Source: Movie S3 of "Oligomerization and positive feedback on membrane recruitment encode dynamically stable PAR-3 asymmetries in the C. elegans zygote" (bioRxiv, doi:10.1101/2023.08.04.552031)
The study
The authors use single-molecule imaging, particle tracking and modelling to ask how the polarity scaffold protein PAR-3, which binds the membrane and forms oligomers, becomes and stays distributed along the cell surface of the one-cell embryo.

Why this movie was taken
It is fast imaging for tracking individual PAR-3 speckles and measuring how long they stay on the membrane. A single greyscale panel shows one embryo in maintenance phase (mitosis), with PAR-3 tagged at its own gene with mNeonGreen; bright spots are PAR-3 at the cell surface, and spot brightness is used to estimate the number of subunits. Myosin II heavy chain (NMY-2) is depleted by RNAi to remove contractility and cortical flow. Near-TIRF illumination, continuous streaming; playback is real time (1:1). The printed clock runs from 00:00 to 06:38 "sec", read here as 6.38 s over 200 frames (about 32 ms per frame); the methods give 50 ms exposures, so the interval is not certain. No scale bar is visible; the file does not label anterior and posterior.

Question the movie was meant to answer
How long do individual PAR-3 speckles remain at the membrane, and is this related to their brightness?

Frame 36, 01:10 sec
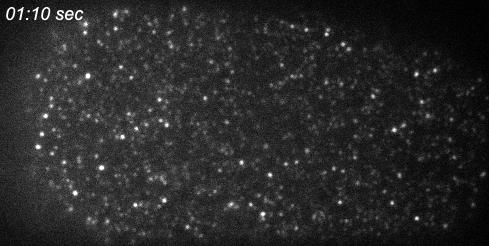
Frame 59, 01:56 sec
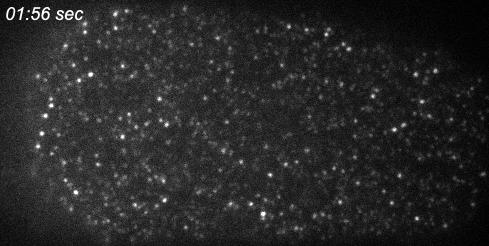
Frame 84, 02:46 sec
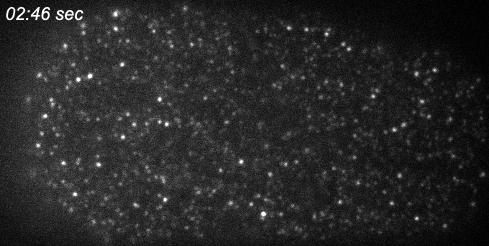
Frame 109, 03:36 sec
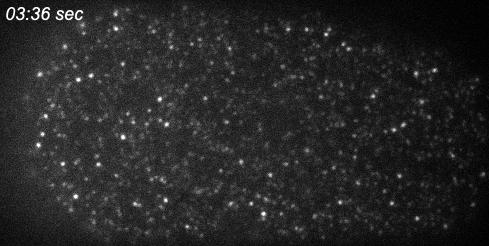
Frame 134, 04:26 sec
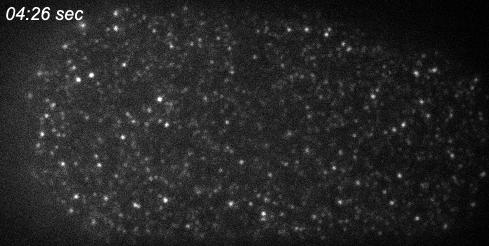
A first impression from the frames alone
A cluster shifts sideways as it loses brightness, then creeps partly back as it regrows. Frames: from about frame 40 to 57 this cluster fades markedly, and in the same frames its centre shifts by nearly a spot width. It then stays near the new position for about 100 frames. From about frame 160 to 200 it brightens to rival its starting level and its centre moves partly back. A dim speckle about two spot widths away keeps its place, so local sliding of the membrane is unlikely. Inference: simple bleaching or gradual subunit loss should dim a spot without moving it. The coupling suggests that the spot was two unresolved oligomers, one of which left and was later replaced, or that an oligomer lost subunits together with an anchor, moved to a new site and regrew. Either would change how brightness is converted to subunit number. The late gain, against general dimming, needs unbleached subunits or fluorophores returning from a dark state.

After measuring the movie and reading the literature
One bright PAR-3 spot glides, dims, recovers
In one worm embryo a single very bright spot of the polarity protein PAR-3 slid about 0.4 micrometres in a straight line while losing over 40% of its light, then regained its brightness while drifting half-way back; other bright spots also dimmed and recovered but without such a slide, so the link between moving and dimming rests on this one event and its cause is untested.

What is untested. The cause. Nothing in the file measures depth, membrane or microtubules, and the other movies opened cannot show a one-second event of a bright oligomer. The full sequence was seen in 1 of 41 bright, long tracks in one embryo.

What is seen. A very bright PAR-3 spot in the anterior half stays confined for about 37 frames, then glides 4.2 pixels (about 0.42 um) by frame 57 in an almost straight line, losing at least 44% of its light. It keeps its new place while its brightness wanders, then over the last 50 frames regains its starting brightness and moves about half-way back. The membrane texture around it shifts by half a pixel and a speckle 1.2 um away barely moves, while the same registration recovers the full move on the spot itself. Clipping makes the loss a lower bound but cannot shift the centre.

What it is not. Two overlapping oligomers, one of which left, would have to lie almost ten pixels apart to move the centre this far. The second place is empty, the destination was dark beforehand, and a single compact spot passes through the positions between. Loss and regrowth of subunits remains possible but is fast, stepless and fully reversed, and no detected speckle approached during the regain.

What it may be. I prefer, at about 40%, a particle moved sideways and slightly deeper in the near-TIRF light and later raised again. Several measurements speak against a tidy version. The dimming outlasts the slide; brightness later varies without lateral motion; at matched positions the spot is brighter on its way back; the membrane around it did not dim. Most importantly, 6 of 7 bright spots that dipped and recovered did so without a move of two pixels, and spots that moved dimmed as often as they brightened. Chance overlap of two common behaviours is therefore a serious rival (about 20%).

Nearest knowledge. In myosin-depleted zygotes microtubules pull membrane inward at similar speeds (PMC2924899), but with broader cones than the still neighbourhood allows here. PAR-6 puncta come and go from the TIRF field, and some cytoplasmic ones contain PAR-3 (PMC3335856).

Consequence. The authors size oligomers from initial intensity and track 20 frames, so their release rates are untouched. In this embryo, 7 of 41 bright spots changed apparent brightness reversibly by a third or more; brightness over long tracks should not be read directly as subunit number. The paper, in the passages and figures opened, does not report the event.

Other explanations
(1) Chance overlap of two separate ordinary behaviours, a lateral run and a brightness fluctuation of whatever cause: ~20%. For: 6 of 7 dip-and-recover spots did not move >=2 px; movers dim as often as they brighten (5 v 5). Against: rho -0.97 and near-simultaneous onset (frame 37-39 and 38.5-40).
(2) PAR-3 on an endosome or sub-surface body carried along a microtubule: ~18%. For: straight run, mean 0.44-0.69 um/s (50-32 ms/frame). Against: confined at other times; no vesicle marker.
(3) One oligomer losing subunits with an anchor, moving, regrowing: ~15%. For: abrupt onset; exponential (relaxation) and ramp fit equally. Against: 44% in ~1 s v slow disassembly (Fig 4F intercept roughly 0.1 per s by eye), no steps, full regain under continuous laser with no visible arrival.
(4) Two fixed unresolved oligomers, one leaving: ~2%. Needs ~9.8 px separation; predicted second site 62.8 v 55.6 and 53.7 v 54.2 background; spot seen at intermediate positions. Two-emitter fits lower rms slightly (e.g. 9.7 to 7.3 at frame 31) but with 2 more free parameters and a minor second component, not two spots at the required distance.
(5) Local sliding, stage or focus drift: ~2%.
(6) Another spot passing through: ~1%.
(7) Clipping/compression, or dark states alone: ~2%; neither moves a spot 4 px.

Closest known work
Nearest: PMC2924899 (opened by keyword; Redemann 2010). In nmy-2(RNAi) zygotes microtubule pulling draws membrane inward at 0.91 +/- 0.66 um/s, mean life 2.5 s. Same: myosin depletion, mitosis, similar speed and duration. Differs: PH::GFP membrane, posterior-enriched, bases >2 um wide and 1-2 um deep; here anterior, and a neighbour 1.2 um away stays. Left as new: one PAR-3 spot showing the lateral part of such a motion with dimming, if that is what it is.
PMC3335856 (opened by keyword): TIRF of PAR-6 puncta appearing and disappearing from the focal plane; some cytoplasmic puncta contain PAR-3, some PAR-6 on early endosomes. Differs: no lateral run tied to dimming and recovery.
PMC10238861 (opened by keyword): PAR-3 clusters diffuse slowly with flow, mean intensity as size proxy; no isolated run tied to brightness in passages read.
PMC11383301 is the source. Chang and Dickinson 2022 not retrievable.

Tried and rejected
Two-emitter geometry: rejected. Neighbour sliding, with positive control: rejected. Coupling of displacement to dimming across spots: no signed effect (p=0.36); absolute change larger in movers (0.21 v 0.12, p=0.0003) but movers were chosen at their maximum. Dip-and-recover with displacement: 1 of 7. Excess of directed runs: none (15 v 19.7 expected from shuffled steps; stricter 2 v 1.7), and the other strict run, at (294,27), did not dim (ratio 1.1). Broader spot when bright (1.75 v 1.45 px) mostly vanishes in 3-frame averages. Single position-brightness curve: rejected. Membrane ring dimming: not significant. Visible fusion in late frames: none in 65 of 65. S4/S5 replication: uninformative. Late regain as unique: no (2 of 8 very bright long tracks gained >=40%).

